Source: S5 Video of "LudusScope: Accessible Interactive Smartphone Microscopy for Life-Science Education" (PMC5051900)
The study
The authors build a low-cost, 3D-printed smartphone microscope in which live Euglena gracilis, a single-celled motile organism, swim in a thin microfluidic chamber (170 µm deep). Four LEDs around the sample, worked by a joystick, give light from different directions, and phone apps track chosen cells.

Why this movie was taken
It demonstrates the tracing app. The user taps a cell to start tracking, light is given from one direction, and after an acoustic signal the user changes the light direction. The trial is repeated. The movie shows the app screen: live microscope image on the left, with a red circle marking the tracking region, a speed readout (mm/sec) and a 0.1 mm scale bar; a box on the right, apparently the zoomed-in view of the tracked region; and a "Time" counter whose unit and direction are not stated. A pop-up "Euglena Trace" plots the recorded path, blue before and green after the light change, with its own 0.1 mm bar. No fluorescent markers. Playback speed is not stated.

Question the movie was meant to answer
How does the swimming path of an individual Euglena relate to the direction of the light and to a change in it?

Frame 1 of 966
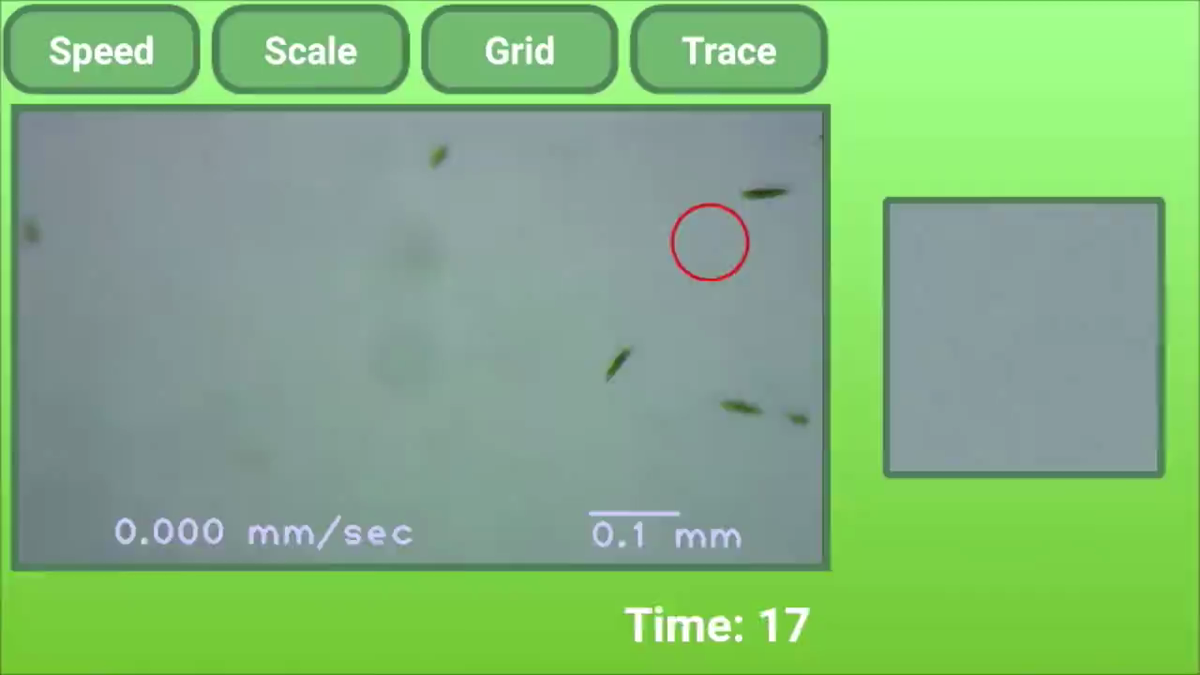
Each spindle-shaped body is a single *Euglena gracilis*, seen without a label because its chloroplast pigments absorb light. From other work, one emergent flagellum pulls the cell forward while it rolls about its long axis, at about one to two turns per second, tracing a helix. Beside the flagellar base sits a photoreceptor, the paraflagellar body, containing photoactivated adenylyl cyclases that make cAMP in blue light. As the cell rolls, the pigmented eyespot is thought to shade this receptor periodically, so side light becomes a flickering signal that can alter the flagellar beat and turn the cell. This lets a photosynthetic cell approach moderate light and avoid damaging light. The experiment asks whether one cell's path follows light direction and bends when that direction changes.

At present the cells are sparse and most look elongated, about 50 µm long in the clearest profiles, the shape typical of swimming rather than rounded, stressed cells. Their long axes point in several directions, so no common alignment is evident. Shorter or blurred cells are probably tilted or at other depths in the chamber. The tracking circle is empty, so 0.000 mm/sec does not mean a cell has stopped; one frame shows neither motion nor the direction of the stimulus.

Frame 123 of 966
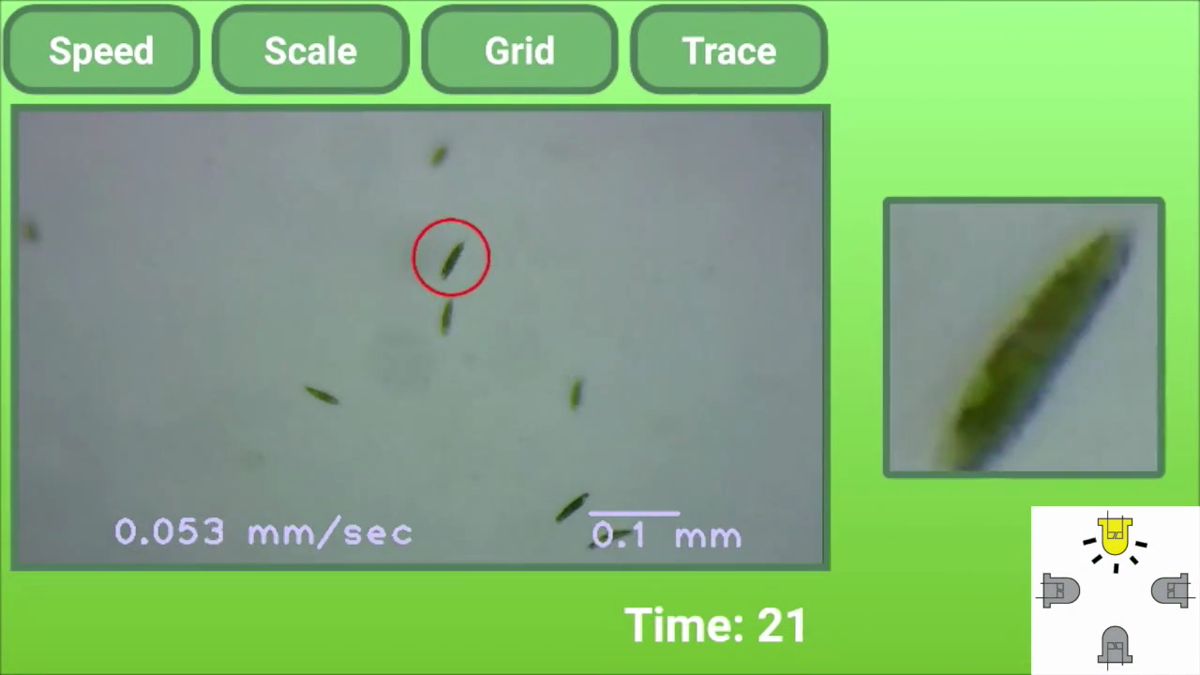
The tracked *Euglena* behaves as a negatively phototactic cell. Lit from the right, it swims almost straight left, covering about 0.10 mm per timer count against the live scale bar; the smoothed readout gives only 0.05–0.08 mm/sec. After the light moves to the top, it does not simply bend down. Its front first tilts about 20° up-left, toward the new source. The cell then nearly stops, turns almost end-on to the viewer and comes out steep, heading down-left, away from the lamp. The turn takes about two-thirds of a count, and the dip to 0.053 mm/sec fits this passage through the chamber's depth.

With light now from the side, rolling would again modulate illumination of the photoreceptor. In other work, bright light switches the flagellum from a forward-swimming beat to a sideways-turning beat [PMC11588070]; probably that happened here, with cAMP as one possible signal.

The population responds unevenly. One neighbour, rising up-left, reverses at about the same time, whereas another keeps swimming right and down, even toward the right-hand light earlier. A third spins on the spot, beginning after it meets another cell and well before the light change, so its rotation is not an answer to the new lamp. Two cells stay in place, so they are resting or stuck. One turn supports light steering but does not exclude a spontaneous turn; a repeat is needed.

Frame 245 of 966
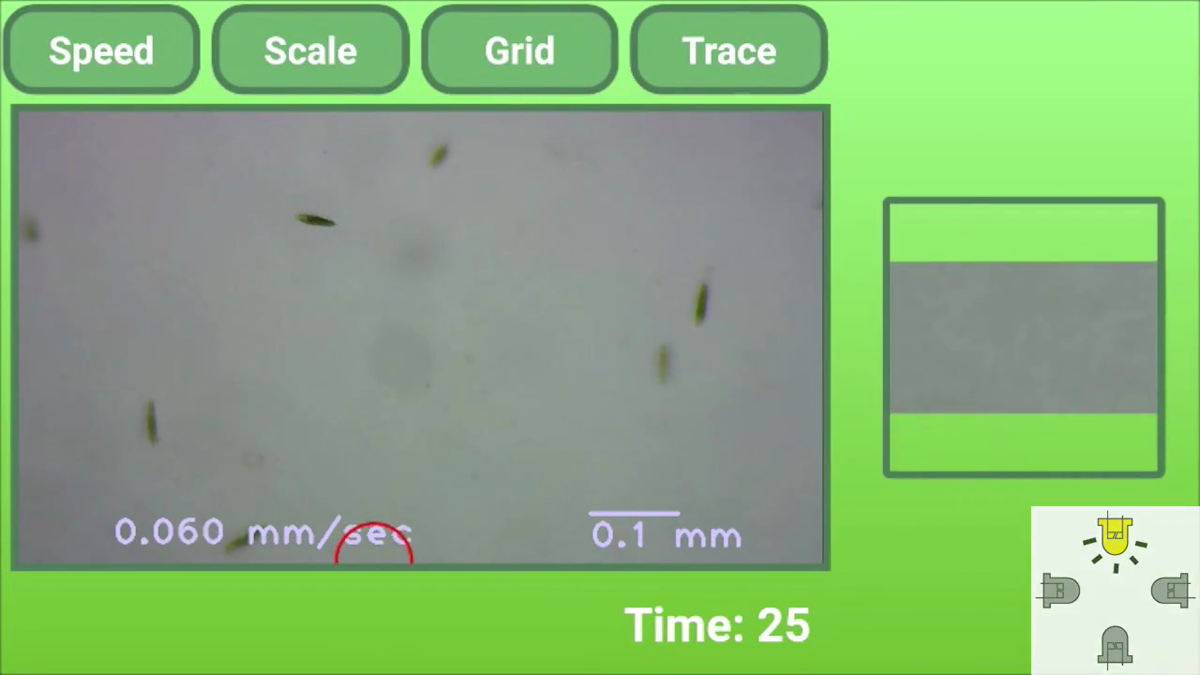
The tracked *Euglena* completes its reorientation and then holds the new course, swimming away from the top light until it leaves the bottom of the field. Its long axis, still oblique at first, straightens gradually to nearly parallel with the light direction by about count 24. This gradual finish suggests small corrections after the initial sharp turn. In the usual model, flicker at the photoreceptor fades as the cell aligns, so steering weakens and the course stabilizes. Displayed speed recovers from 0.053 to 0.078 mm/sec, supporting the idea that turning caused the earlier dip. The final 0.060 is no sign of slowing, because the tracking circle no longer holds a cell.

Several other swimmers also head down, including ones entering from the top, but one of these later turns sideways. At least two travel upward toward the light. Negative phototaxis is therefore common here but not universal, perhaps reflecting differences in light adaptation or simply undirected swimming. The two stationary cells still have not moved.

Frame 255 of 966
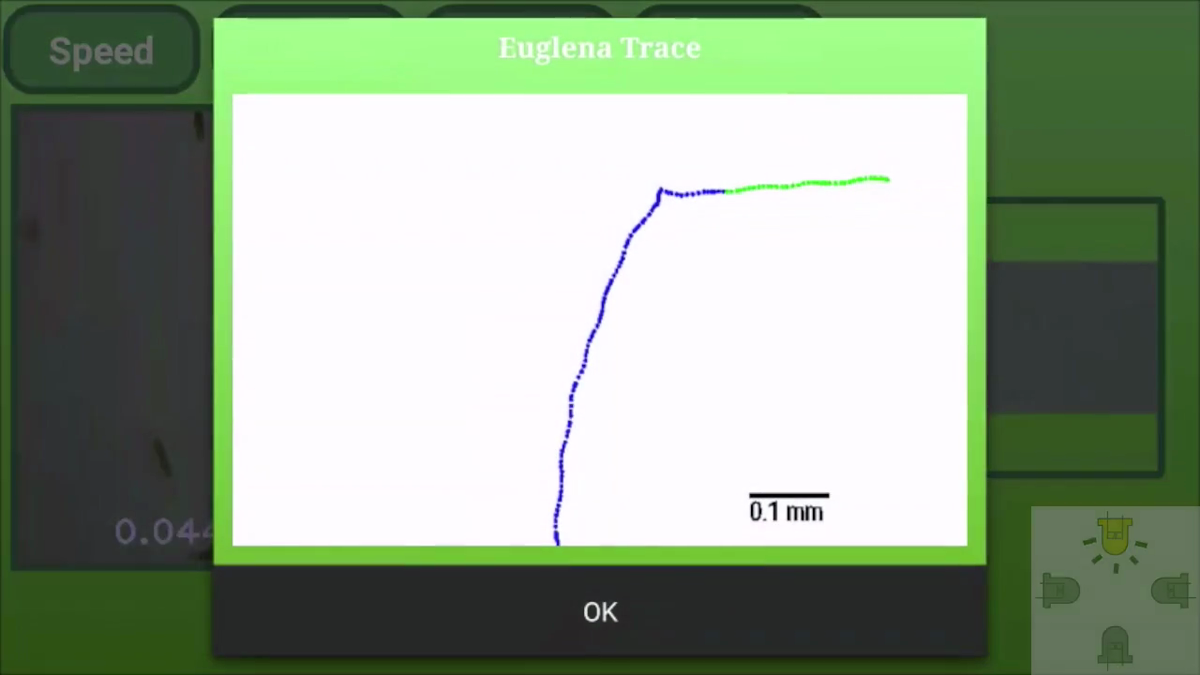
The recorded path shows the tracked *Euglena* steering in stages: a delay, a sharp turn, then slow alignment away from the top light. Having entered from the right and left at the bottom, the cell must have drawn the green stretch first, so green here means before the light change and blue after, opposite to the stated key. If the switch marks the change accurately, the cell kept swimming left for about 0.08 mm, which took it close to 1 s, before turning. The field dimmed about 0.3 s after the marked point, so if that dimming is the lamp's true switch, the delay was nearer 0.6 s. Either allows roughly one body roll at the usual rate of about one per second. Held cells change their flagellar beat about 0.23 s after a step up to bright light [PMC11588070], so the rest of the wait may be the time to roll into the right phase rather than slow signalling.

The corner carries a tiny hook upward, where the front swung toward the lamp before turning away. After it, the path steepens gradually over about 0.4 mm, supporting successive small corrections. Its fine waviness fits helical swimming, though tracking jitter could contribute.

Beside the plot, one neighbour still moves downward while its axis tilts. The falling speed readout follows loss of the target, so it does not show slowing.

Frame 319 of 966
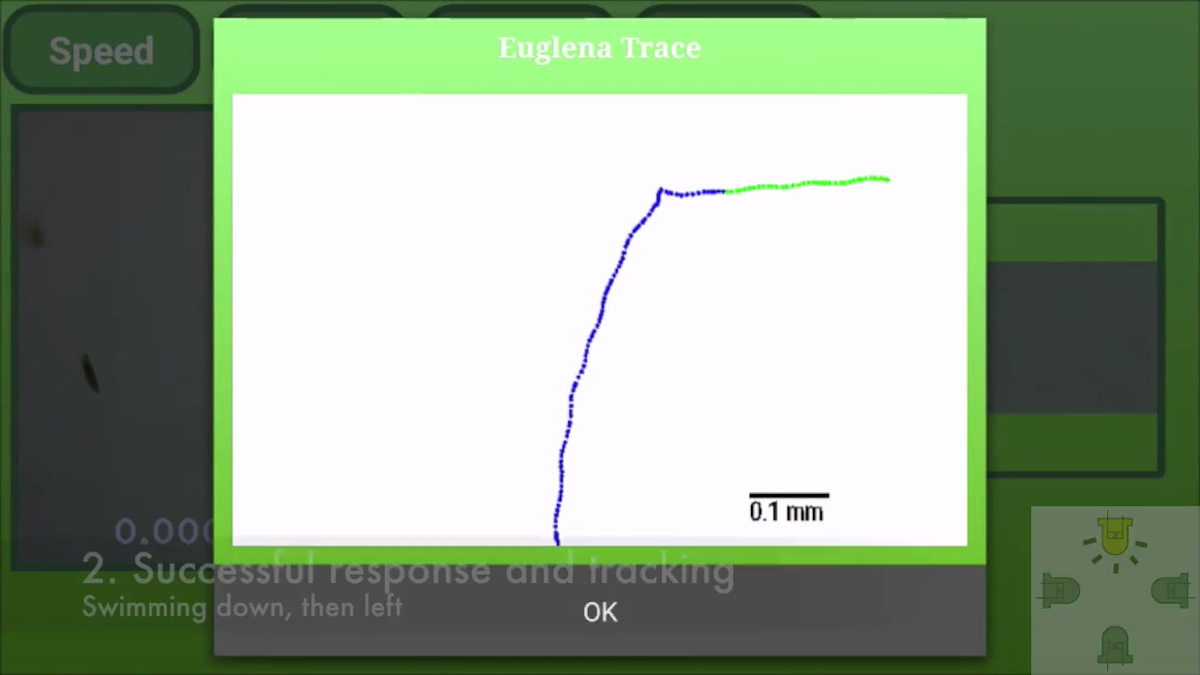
The tracked *Euglena* has gone and its trace is unchanged, but the neighbours beside it show again that cells sharing this light do not all swim the same way. One swimmer comes in from the top and moves steadily down. A lower neighbour continues down, crosses another cell near the bottom edge and goes on until it leaves through the bottom. The cell it crosses is a darker, spindle-shaped swimmer that had come in beside the plot and heads up-left, its axis going from oblique to steep, toward the top lamp if that lamp is still on. The two pass each other and each keeps its own direction, so neither has reversed. The climber's steepening course could be attraction to light, from a different adaptation state, or undirected swimming. The blurred cell at the far left stays put, fitting a resting or stuck cell.

The caption now fading in announces a second trial, "down, then left". If light causes that turn, the cell must turn clockwise, the opposite way to the first, which would argue against a fixed turning bias.

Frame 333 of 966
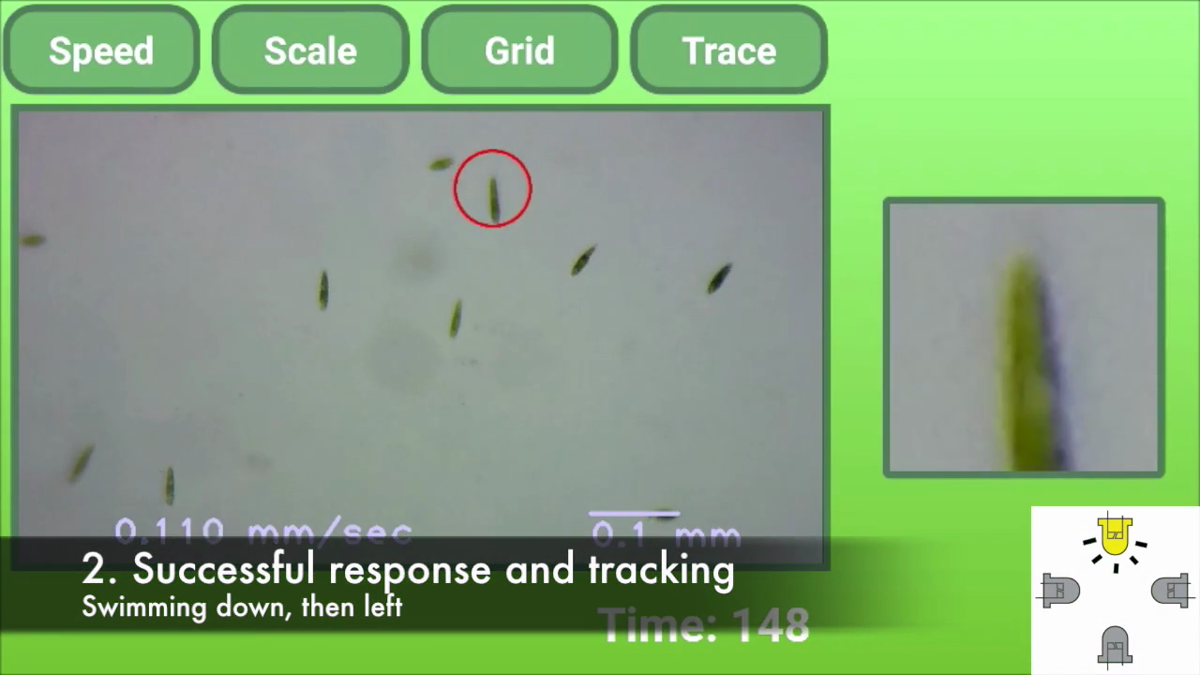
The swimming *Euglena* now act as a far more uniform, negatively phototactic group than in the first trial. With the top lamp on, all seven cells that travel move down or down-left. The newly tracked cell is already nearly parallel to the light and holds a straight downward course, advancing about 0.05 mm. In the usual model, a cell pointing away from the lamp gets little periodic shading as it rolls, so it has little cause to turn; this makes a good baseline for the coming light change. Its neighbours cover similar distances, but several stay oblique, perhaps because their alignment is incomplete.

The tracker has only just locked on, so the rise to 0.110 mm/sec is probably start-up averaging rather than acceleration.

The short cell beside the tracked one and the cell at the far left do not move. Near the bottom, another cell pivots through a large angle without travelling, perhaps because it is attached at one point or reorienting with its flagellum still beating.

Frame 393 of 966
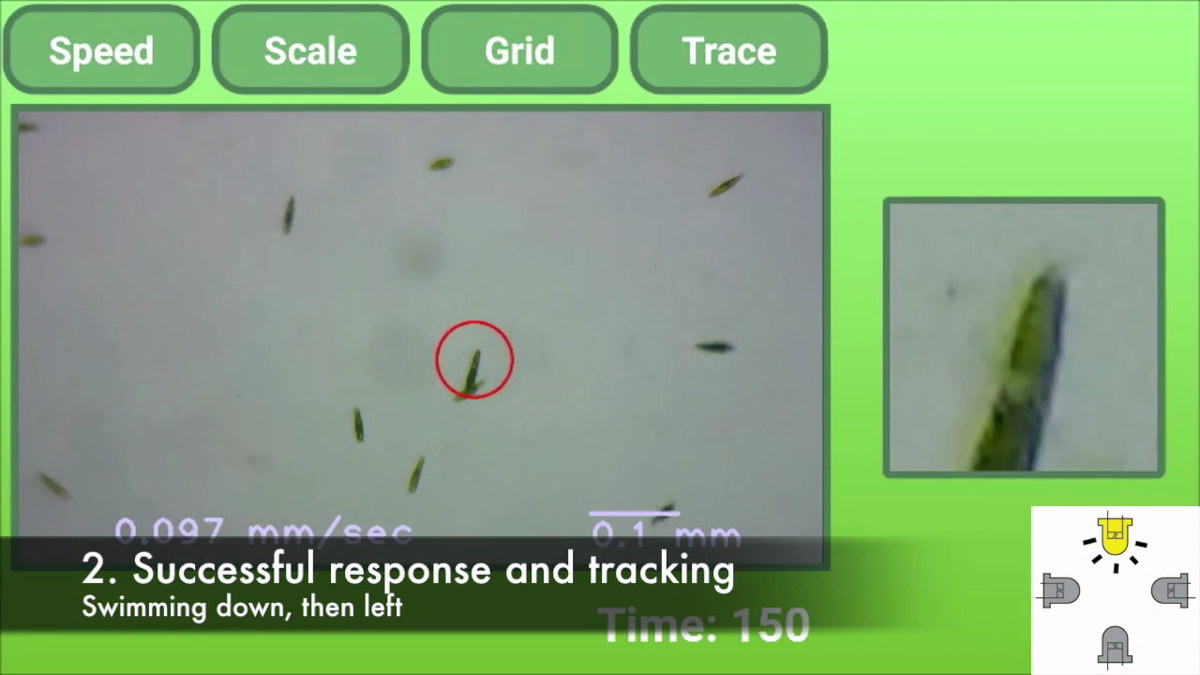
The tracked *Euglena* keeps swimming away from the still-lit top lamp, covering about 0.19 mm in two timer counts. If counts are seconds, that matches the displayed 0.097–0.112 mm/sec. Measured the same way, the first tracked cell also covered about 0.10 mm per count, although its readout was lower, so the two swim at much the same speed. This cell's axis is not fixed: it tilts to roughly 20° down-left, then begins to straighten, with no change of light. This may be part of its helical swimming or a small steering error being corrected. Another swimmer reaches its front end, but the tilt began while the two were still apart, so contact is unlikely to have started it; they may simply overlap at different depths.

The previous note's "uniform" group now looks too strong. The right-hand neighbour slows, looks foreshortened, and swings from down-left to horizontal, drifting right. Newcomers descend at different angles, one almost sideways. Such turns under constant light are probably spontaneous, and they set the background for judging the coming light change.

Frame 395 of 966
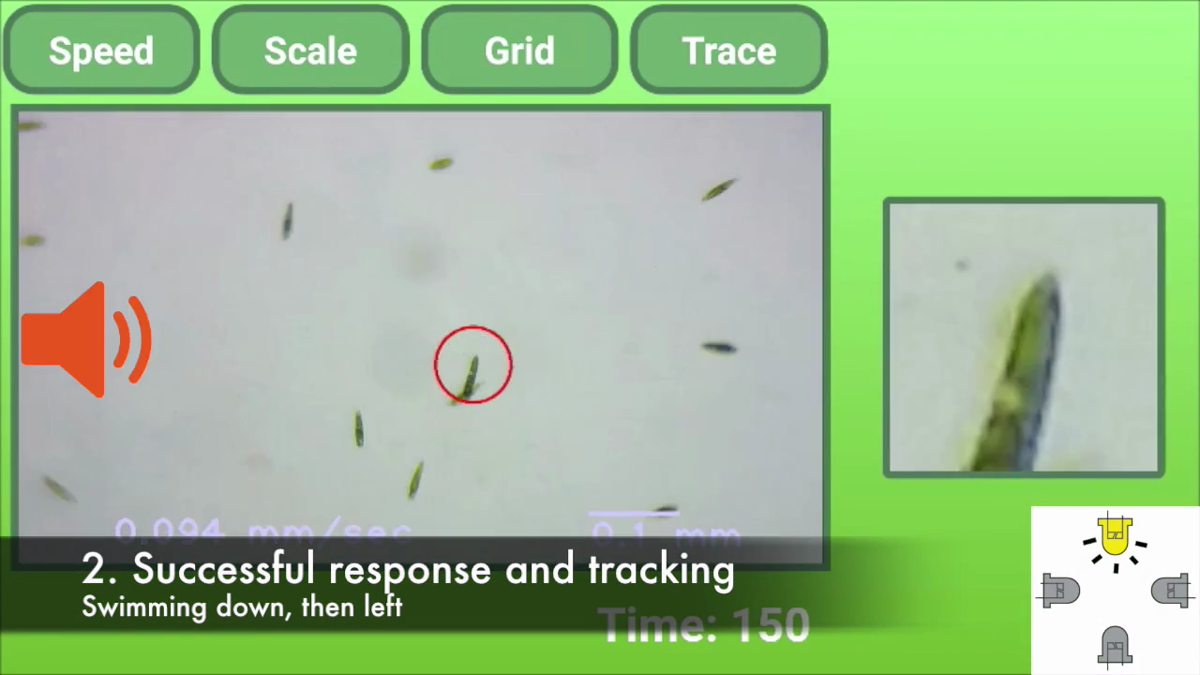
The tracked *Euglena* is still on its baseline course as the sound signal appears, and shows no reaction yet. It advances only about 5 µm down and slightly left, with its axis unchanged and a displayed speed of 0.094 mm/sec. That distance takes about 0.05 s at this speed, probably less than a tenth of a body roll. The cell could not yet have compared lit and shaded phases at its photoreceptor, so no turn is expected; in the first trial the turn came about 0.6 s after the field changed brightness.

The other swimmers also keep their earlier headings: most go down or down-left, the right-hand neighbour goes right, and a lower-left cell goes down-right. The cell near the bottom edge keeps pivoting, so its rotation predates any response to new light.

The lamp diagram still shows the top light, but the whole field has brightened. The real switch may therefore already be under way, making this frame a useful approximate time zero for measuring delay, though camera exposure could also explain it.

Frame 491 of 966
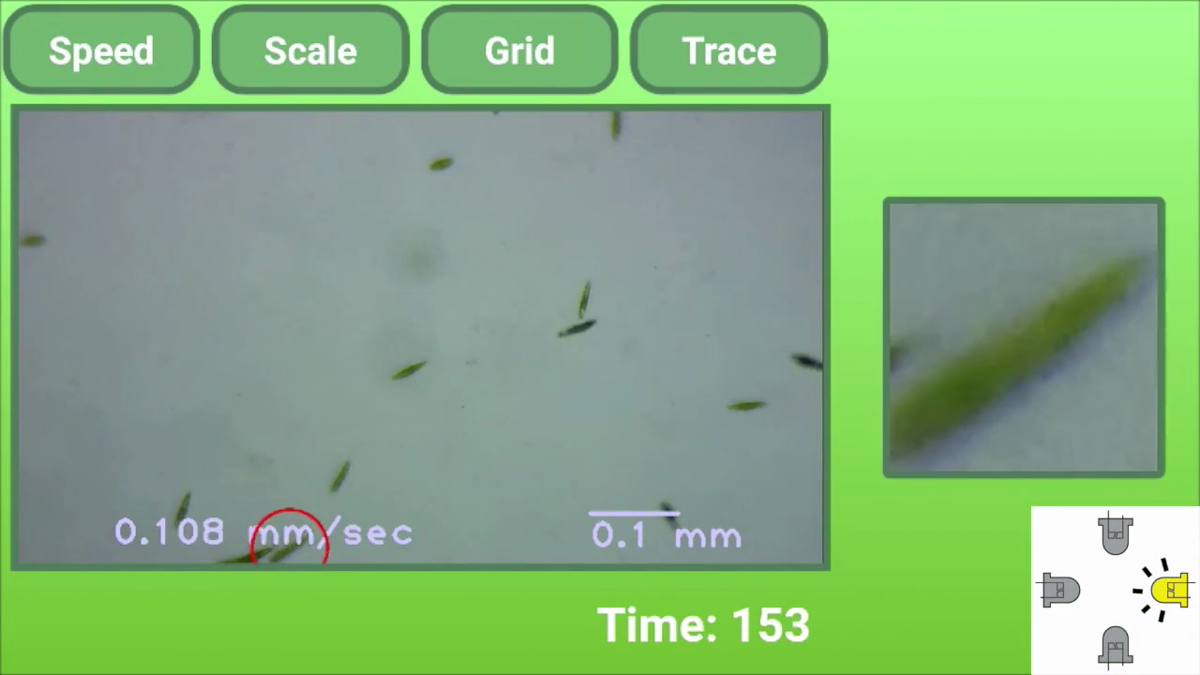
The tracked *Euglena* turns away from the new right-hand light in the same two steps as the first cell. Its front first swings slightly the wrong way, toward the lamp, so that it points down-right. The cell then goes nearly end-on, turning through the chamber's depth, and comes out pointing down-left, about 80° from that swing, in roughly a quarter of a timer count. Seen in the image plane the turn is clockwise, opposite to the first trial's, so a fixed turning bias is unlikely; but because both cells tipped through the depth, their true handedness is not visible. The early swing may be part of helical motion, or the first turning stroke made at an unfavourable roll phase.

Displayed speed falls to 0.072 and recovers to 0.108 mm/sec, again accompanying a turn. The cell then holds about 35–40° below horizontal for more than 0.2 mm, so its alignment is only partial.

Two newcomers from the right swim nearly straight left, but several neighbours keep descending steeply, with only a modest leftward slant, and one drifts toward the lamp. Sensitivity probably differs between cells.

The field's sudden brightening as the sound signal appeared relaxes over the next count, as a camera adjusting to a new lamp would. If that jump marks the switch, the cell was end-on about 0.6–0.7 s later, much the same delay as the first cell.

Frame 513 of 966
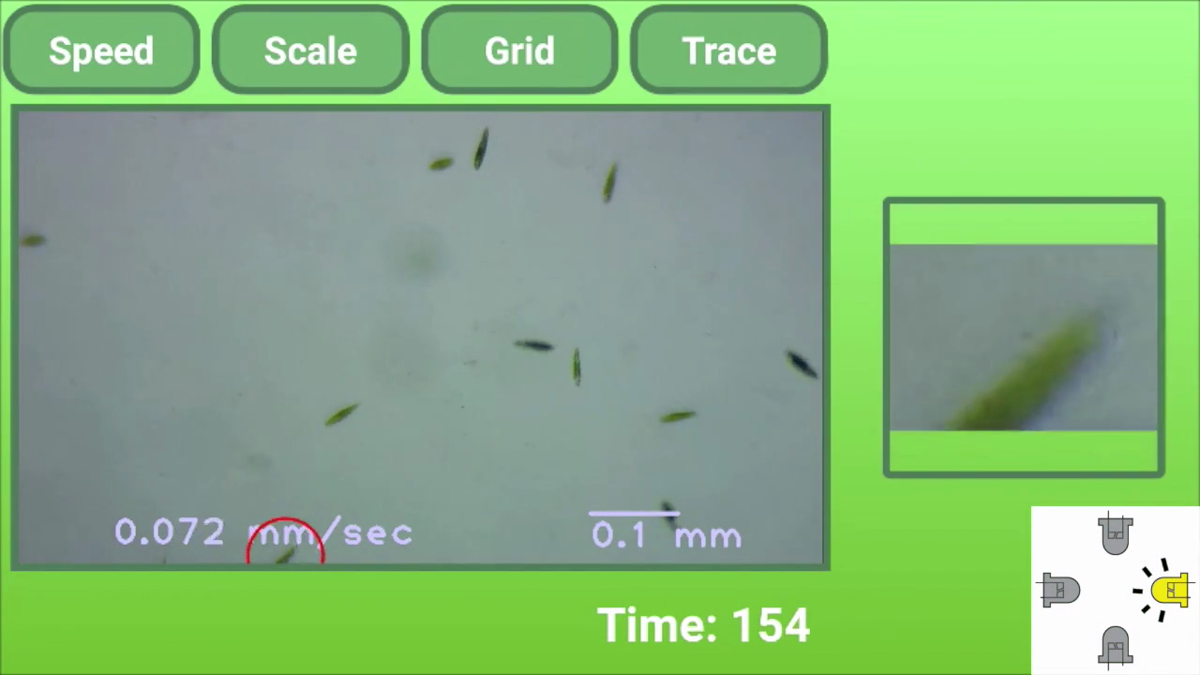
The tracked *Euglena* leaves through the bottom still swimming obliquely down-left, so it is never seen to align fully with the right-hand light. The circle then picks up the neighbour that was following it down, so the fall from 0.108 to 0.072 mm/sec joins two cells and is not one cell slowing. The end of the coming trace may be contaminated too.

That neighbour is still steering: its axis shifts from steep to about 45° as it nears the edge, probably a later version of the same turn. Near the middle, a dark swimmer steepens beside another cell, then swings in less than a count to nearly horizontal and moves left. Brief contact could have caused the first swing. Its partner keeps descending about 0.08 mm with almost no leftward turn, as do two cells from the top, while one cell on the right swims nearly straight left. Cells under the same lamp therefore differ in response timing or sensitivity, perhaps with adaptation state.

